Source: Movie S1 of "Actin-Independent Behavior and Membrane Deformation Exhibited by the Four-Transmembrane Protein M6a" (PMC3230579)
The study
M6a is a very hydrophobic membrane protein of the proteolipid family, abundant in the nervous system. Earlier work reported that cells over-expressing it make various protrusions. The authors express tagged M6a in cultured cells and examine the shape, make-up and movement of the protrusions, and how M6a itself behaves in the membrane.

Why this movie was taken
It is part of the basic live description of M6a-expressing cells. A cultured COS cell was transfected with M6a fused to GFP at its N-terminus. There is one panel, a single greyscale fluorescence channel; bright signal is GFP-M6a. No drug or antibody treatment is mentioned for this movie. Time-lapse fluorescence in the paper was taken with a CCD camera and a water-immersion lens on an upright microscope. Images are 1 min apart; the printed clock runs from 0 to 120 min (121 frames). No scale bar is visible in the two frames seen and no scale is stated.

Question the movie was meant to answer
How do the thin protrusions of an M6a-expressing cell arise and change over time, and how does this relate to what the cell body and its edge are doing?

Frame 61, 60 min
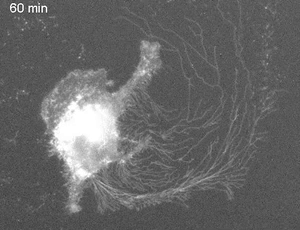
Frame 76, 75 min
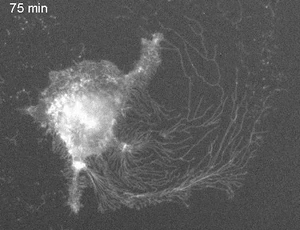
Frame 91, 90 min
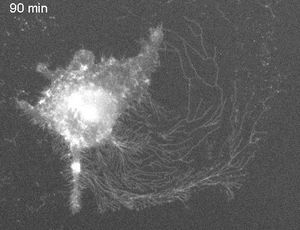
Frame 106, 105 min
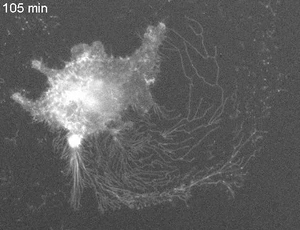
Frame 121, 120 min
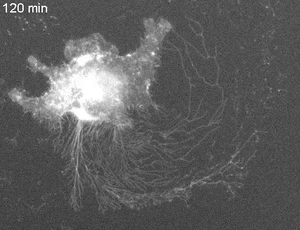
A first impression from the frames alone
Threads turn into stationary dots from the outside inward, leaving M6a membrane behind. Seen: the outermost lattice becomes rows of dots from about 52 min, and the loss later reaches strands nearer the cell. Fresh bundles and some long upper arcs stay continuous. One far strand already looks beaded at the start. Inference: old tubes pearl and sever, so thread age, distance from the cell or loss of membrane supply may set the order. The surviving upper arcs argue against age alone. Retraction fibres in other migrating cells carry vesicles called migrasomes, rich in tetraspanins, which also span the membrane four times though they are a different family. Whether these dots are comparable is untested.

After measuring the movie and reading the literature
Old trailing threads break, mostly without leaving dots
Behind one moving cell that expresses M6a, nine of 44 tracked trailing membrane threads were lost within two hours, mostly far from the cell, but they left no more spots along their paths than chance, so threads turning into dots is not the general rule.

Against the headline first. Nine of 44 tracked thread segments were lost in this one cell, and along their paths only 6 spots remained at the end, against 7.8 expected by chance. Threads turning into dots is therefore not the general rule for the threads that could be tracked. The tests that would settle the nature of the dots (bleaching single dots, a second membrane dye, a focus series) cannot be run on this film.

What is seen is a trail that breaks down. As the cell moves left it leaves a fan of M6a-rich threads. The outermost column holds 0.89 of its continuous line until about 50 min and 0.66 at 62 min; the next strand falls from 0.96 at 62 min to 0.25 at 110 min, while the upper arcs keep 0.88. Loss is commoner far from the cell: 7 of 21 segments beyond 60 px against 2 of 23 nearer. Among the nine lost, however, time of loss does not follow distance (rho 0.17, p 0.66), so no inward wave is shown. Distance and age cannot be separated here.

The best-seen strand parts at about 63 min, and its loose pieces move and shorten without forming a row of beads. A thread in Movie S3 slackens before latrunculin and snaps after it, again without beads. Both fit slackening and breakage, but the cause is untested.

The puncta are real but mixed. Of 59 final spots, 29 match one present in the first minutes and 15 match neither earlier set. Their number falls from 82 to 59, and only 29 of the 82 early spots last. The far column was already beaded at the start. Some spots may be anchors, but adhesion was not imaged. My first measure suggested that spots brighten; spots chosen beforehand dim, so that was selection. One hooked end does gather into a spot, its peak rising from 16 to 38 while nearby signal falls about 12%. The dense outer mesh was only partly tracked, so local beading there stays possible.

The source paper already reports that very many tubules detach, fall off and scatter. Figures 1-5 show no time course of this trail. Elsewhere, broken retraction fibres are known to leave beads called retractosomes (review) and to break between stationary tethers. What remains new is a timed description of trail loss in a single M6a-expressing cell: a modest new case of a known kind.

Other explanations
1) Pearling and scission in place (retractosome-like): about 15% as the main route; possible locally. For: the hook at (278,90), 1 event, peak 16 to 38 while box signal falls 1,329 to 1,167 between frames 61 and 116; lower outer bundle looks beaded late. Against: chance-level spots on 9 of 9 lost segments pooled; spot number falls; the 1.3-fold brightening of spots chosen at the end was selection, since spots chosen in advance dim (mid-movie choice 121.7 to 69.5, only 15 of 70 rise). The dense outer mesh, where dots are most evident, was only partly tracked, so pearling there is not excluded.
2) Invisible intact thin threads, focus or bleaching: about 10-15% as a full account. For: general dimming, no bleaching test or second dye. Against: upper arcs persist; strand pieces move apart.
3) Age, distance or tension sets which threads go: not separable; farther threads are also older. More loss far out (7 of 21 beyond 60 px vs 2 of 23 nearer) fits either. Surviving upper arcs lie inside lost strands, so they do not argue against age.
4) Migrasomes: about 5%; no scale, marker or visible growth to large vesicles.

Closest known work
Nearest opened: PMC11473597 (keyword passages), a review describing retractosomes, 50-250 nm vesicles in beads-on-a-string form along broken-off retraction fibres within minutes. Same: broken fibres and a beaded end state. Differs: not M6a, and here the tracked lost threads left no dots above chance. PMC9525614, the primary paper: tried, not in the open collection. PMC5674152: retraction fibres eventually break; stationary integrin-rich migrasomes tether swaying fibres. PMC11900186: fibres degrade with time; bulges favour junctions. PMC9950420: tension-driven pearling. PMC11081009: calls such remnants 'released cell fragments'. PMC6131581 (search abstract only): M6a structurally like tetraspanins. What is left as new: a timed description of trail loss in one M6a cell.

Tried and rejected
Loose ridge threshold (5.7% chance hits), replaced by a continuity filter (0.13%). Pixel-level p values dropped in favour of 44 segments. Brightening of end-chosen spots (1.3-fold) rejected as selection. Frame-to-frame trembling: strand 2 rises 5.3 to 6.7 at frames 61-68, background 5.0-5.6, too weak. Row-by-row strand position spoiled by neighbours. Spot persistence in S2 and S4 was not specific to true dots. Left-field debris: 59% of 74 spots matched at the end vs 8% chance, with a fitted 2 px offset; shows old spots can persist, not how they arose. Literature search for M6a trails found none among the titles shown; limited search.

